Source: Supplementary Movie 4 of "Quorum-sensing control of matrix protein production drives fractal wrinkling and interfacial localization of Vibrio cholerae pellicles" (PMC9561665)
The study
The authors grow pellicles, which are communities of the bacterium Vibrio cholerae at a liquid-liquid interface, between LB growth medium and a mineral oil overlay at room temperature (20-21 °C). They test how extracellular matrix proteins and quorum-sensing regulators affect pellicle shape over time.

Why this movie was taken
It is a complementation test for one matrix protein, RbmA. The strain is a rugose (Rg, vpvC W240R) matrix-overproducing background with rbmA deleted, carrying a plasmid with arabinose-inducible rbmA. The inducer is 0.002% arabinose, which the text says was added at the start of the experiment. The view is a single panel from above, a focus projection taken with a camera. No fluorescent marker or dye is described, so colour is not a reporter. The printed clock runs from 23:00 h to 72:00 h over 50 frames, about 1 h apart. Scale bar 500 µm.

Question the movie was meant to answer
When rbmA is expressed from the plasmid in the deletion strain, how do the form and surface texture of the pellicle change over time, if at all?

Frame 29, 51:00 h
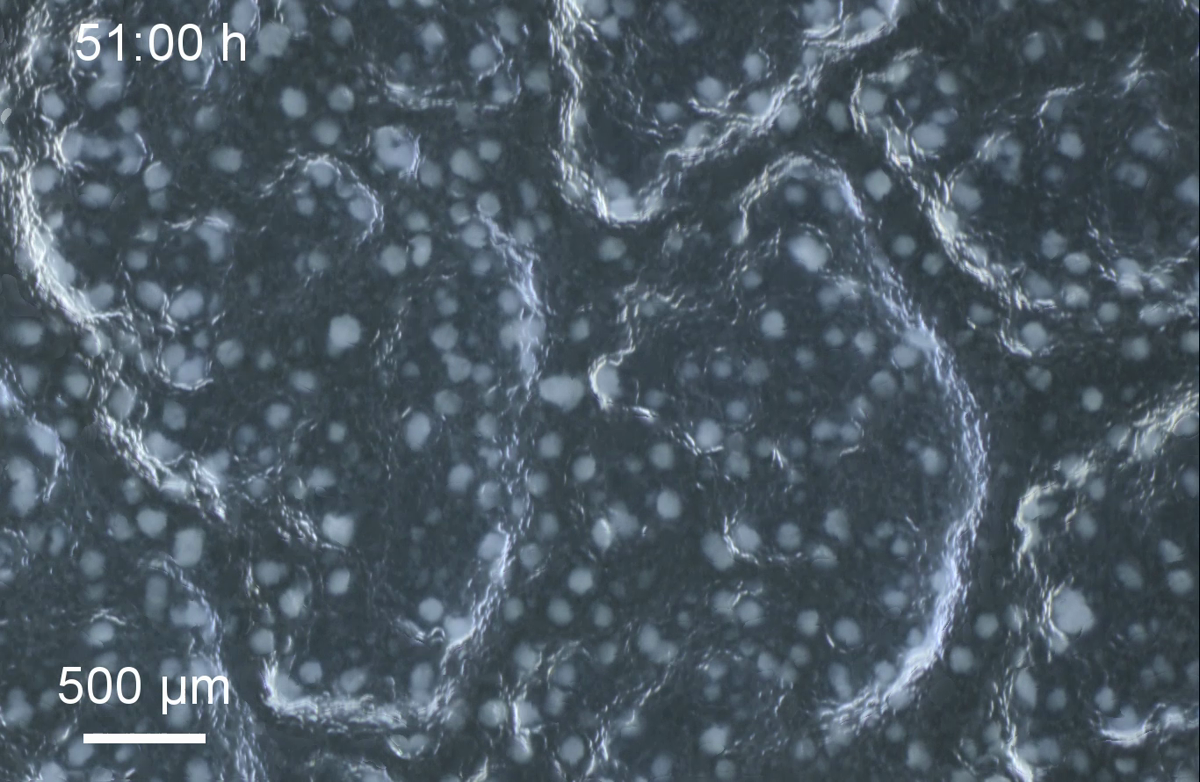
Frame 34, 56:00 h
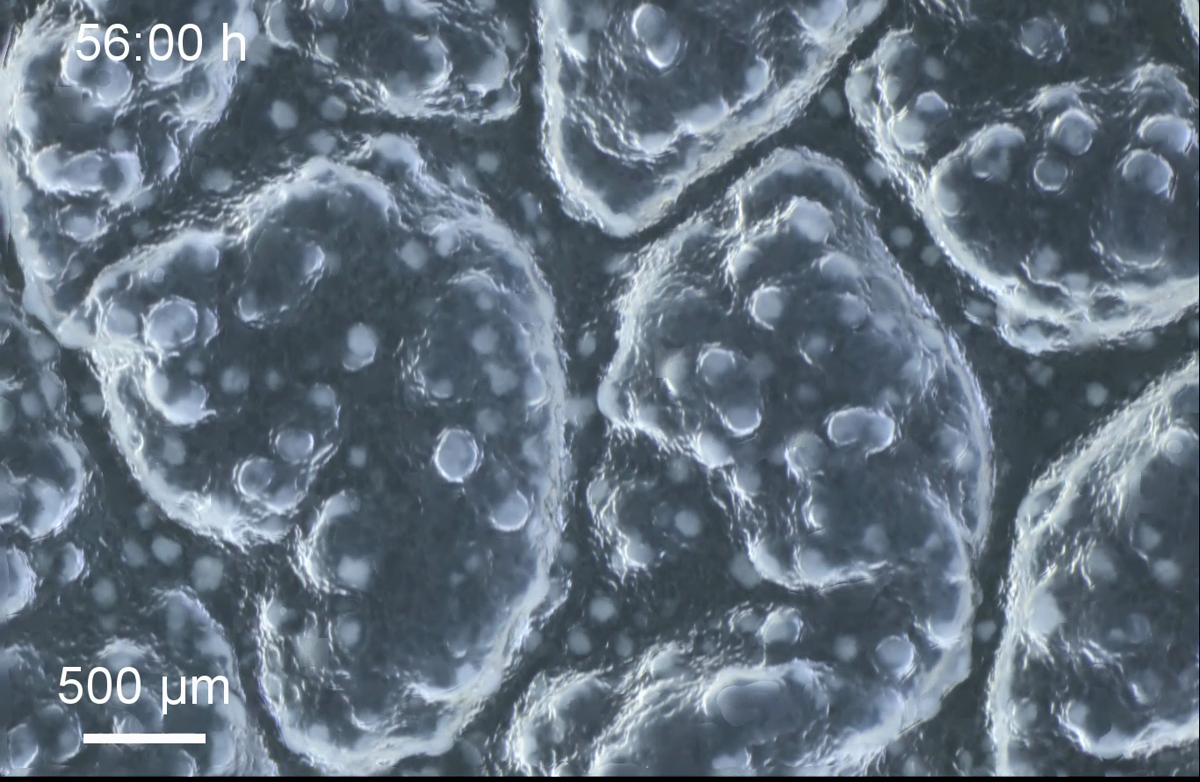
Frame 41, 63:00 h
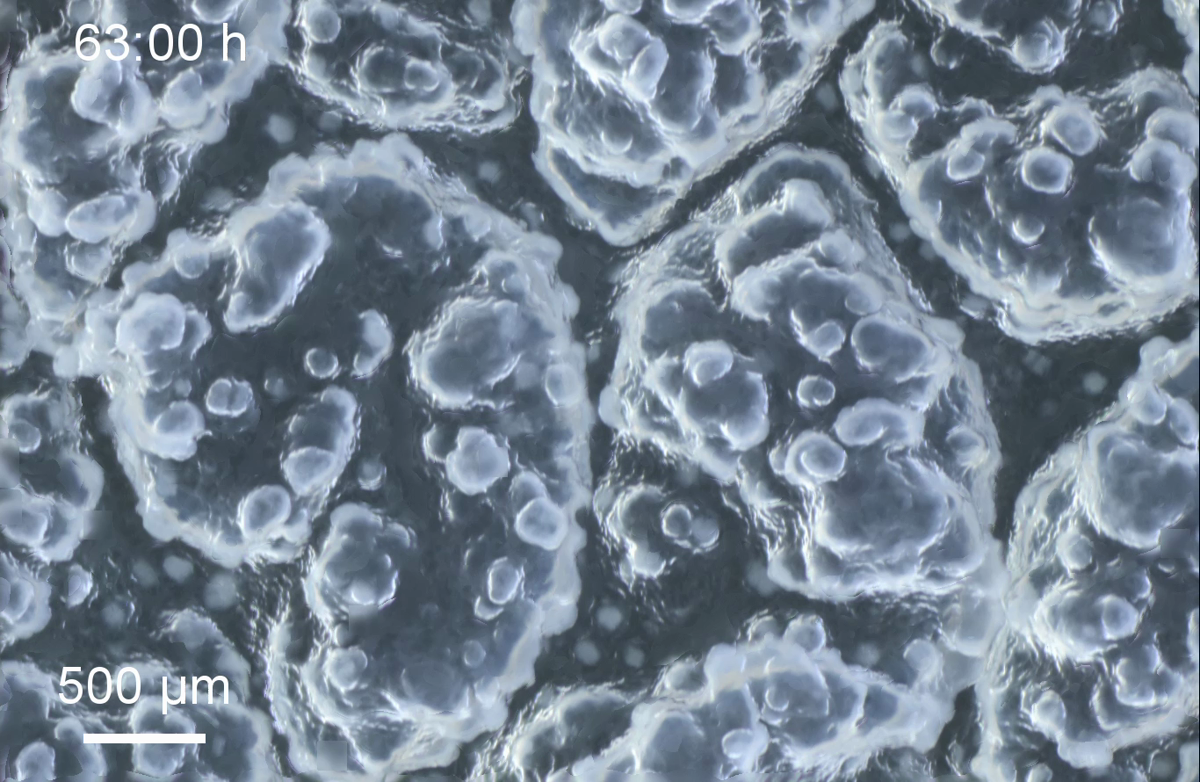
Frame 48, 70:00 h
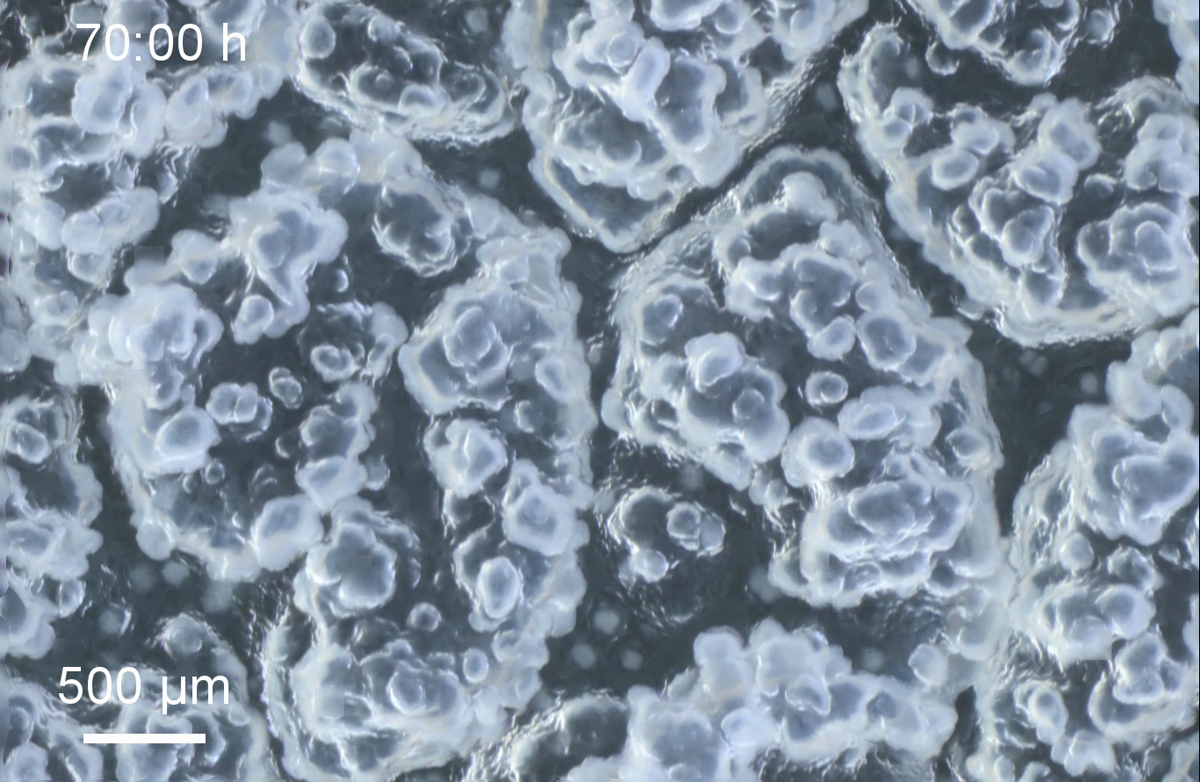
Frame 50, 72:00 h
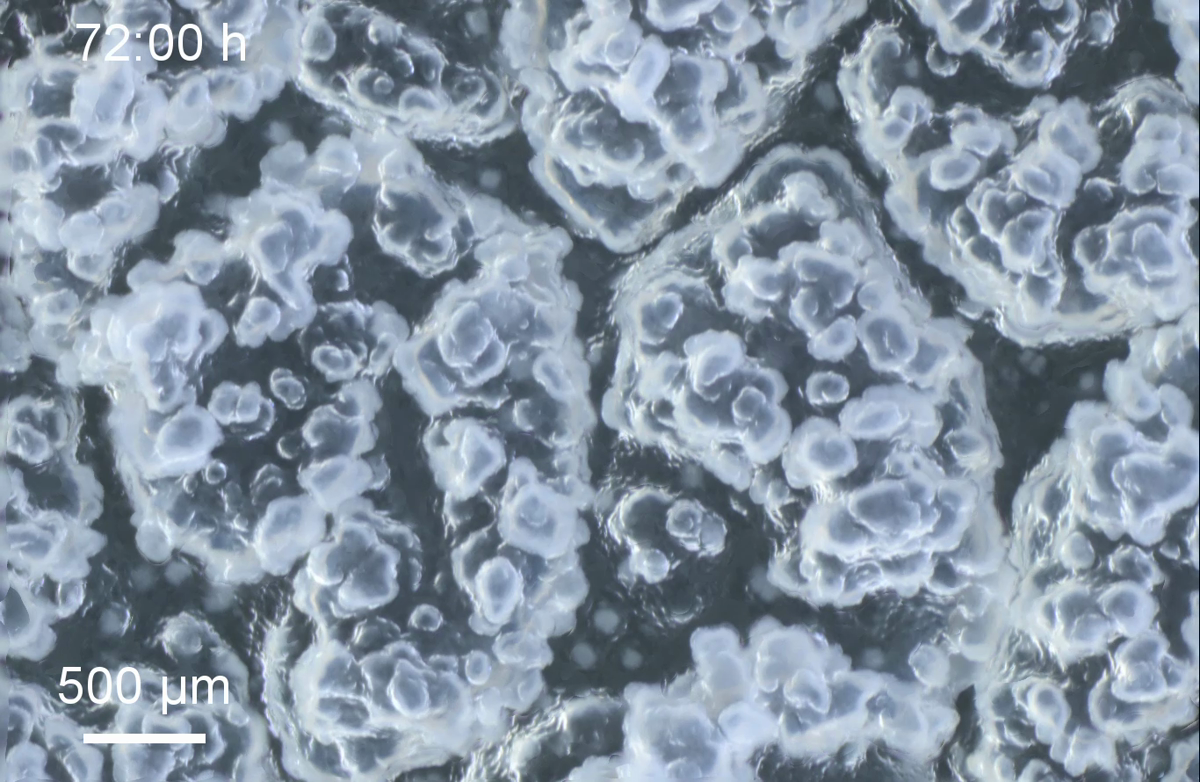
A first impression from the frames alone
Founder clusters have two fates: they become domes inside domains but stay flat in lanes. Seen: before 48 h clusters on both sides of the future margins look alike. From about 52 h many clusters inside domains gain rims and rise as domes, while lane clusters mostly remain flat, unrimmed patches to 72 h. Inference: a cluster is a weak spot, stiff spot or extra-growth spot that buckles only if the surrounding film is compressed, so cluster shape reads out local stress. Local differences in nutrients, in RbmA induction or in plasmid retention could give the same pattern. The background does not explain why one sheet holds two mechanical states so sharply divided.

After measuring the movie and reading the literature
Bacterial clusters dome in raised patches, not lanes
In one movie of a floating sheet of cholera bacteria, 22 of 48 sampled clusters in raised patches had become rimmed domes at 60 h, against none of 32 look-alike clusters in the flat lanes, where the film had almost stopped stretching in the top view.

Two limits come first. The explanation is untested: a top view gives no height, stress, growth rate or RbmA level. And this is one sheet in one movie; the three others opened cannot resolve clusters.

The pellicle begins as a thin sheet with founder clusters about 80 µm across. Near 49-50 h ridges divide it into raised domains and flat lanes. The first reader claimed that clusters then dome inside domains and stay flat in lanes, and that this reads out stress.

The difference in fate is seen. Before the split, domain and lane clusters did not differ in size, brightness or edge score. In shuffled crops scored before unblinding, 22 of 48 domain clusters carried a dome-like rim at 60 h, against 0 of 32 lane clusters and 0 of 40 cluster-free points inside domains. Among large clusters it was 12 of 24 against 0 of 18. Most other domain clusters (21) lay on margin texture and five stayed flat; 21 lane clusters were flat, the rest texture or empty. A small pocket beside a domain, left out of the masks, held a cluster that did gain a rim.

Seeding by clusters is weaker. Of 21 small domes, 11 trace back to a detected cluster, against 13% of random film, but 10 do not, and only 1 of 7 large bulges does. An automatic ring score separated domains from lanes yet was as high at cluster-free domain points, and higher at 72 h.

The stress reading is only partly supported. All regions stretch about 9% until 50 h. By 56 h lanes stand at 1.11-1.16 and domains at 1.27-1.40, by 72 h at 1.04-1.16 and 1.39-1.74. Rims appear while the two diverge; the order is not resolved. Domain film lengthens in projection, so shortening is not shown, though growth in excess could still compress it; uneven growth would fit equally. Stretch was compared by region, not by cluster, and lanes are narrow, so closeness to a margin cannot be separated.

The source paper uses this movie to show that RbmA restores fractal wrinkling; Figs 2-4 show domains and lanes at low power. Figs 1, 5 and 6 and the supplementary pages were not viewed. The same group's 2021 paper, opened by passages, already holds that microcolonies pattern the sheet and their boundaries pin ridges, and models soft parts bending around stiff ones. Left as new is the counted domain-lane difference and the lane stall; searches reached open titles and abstracts only. Deciding test: height maps with growth and RbmA reporters, and cuts across lanes and domain floors.

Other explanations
1) Compressive stress in domains with equal growth everywhere (first reader), about 20%. For: fits the fate split. Against: projected domain film expands while lanes stall, so lane film would have to be hidden below or under margins. Not excluded.
2) Local growth or nutrient and oxygen differences alone, no mechanical gate, about 15%. For: lane stall. Against: nothing measured; it overlaps the best explanation.
3) Viewing effect (lanes lower, shaded, domes shallow or downward), about 10%. Against: lane clusters stay visible in a focus projection. Needs height.
4) RbmA or plasmid differences, about 5%. Against: clusters look alike until 48 h. Not measured.
Confound of all: closeness to a margin. Flat lane clusters lie a median 69 µm from the mask edge, domed ones 224 µm, domain clusters scored as margin texture 50 µm. Lanes are narrow, so a distance-matched test could not be made.

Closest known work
PMC8157956 (Qin 2021 PNAS, same group; opened by passages; its SI not available). Same: founder microcolonies with a thinner infilling layer; microstructure remembered through wrinkling; microcolony boundaries pin secondary ridges in the low-density mode, presumably by concentrating compressive strain; modelled stiff parts stay uncurved while soft parts bend; fractal wrinkling attributed to heterogeneous growth. Left as new: cluster fate counted in domains against lanes, and the lane stretch stall. No such comparison in the passages read.
PMC9561665 (source, opened): RbmA needed for fractal wrinkles; no cluster fate found.
PMC6453567 (not opened, abstract): mechanical wrinkling of V. cholerae biofilms.
PMC5863959 (not opened, abstract): modelled cell death triggering wrinkles.

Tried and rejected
Gradient edge score: dominated by cluster brightness edges; no domain excess. Bright-ring score: separates domain from lane clusters but not clusters from cluster-free domain film. Triangle area stretch: only 7 lane triangles (area peaks near 1.36, ends 0.97; domains 2.30), replaced by pair distances. Size or brightness as predictor of doming inside domains: weak, inconsistent. Not run: blind scoring at 72 h, a second scorer, stretch against fate per cluster, distance-matched comparison, width of domain clusters. Not possible here: height, growth, RbmA or plasmid level, cutting.

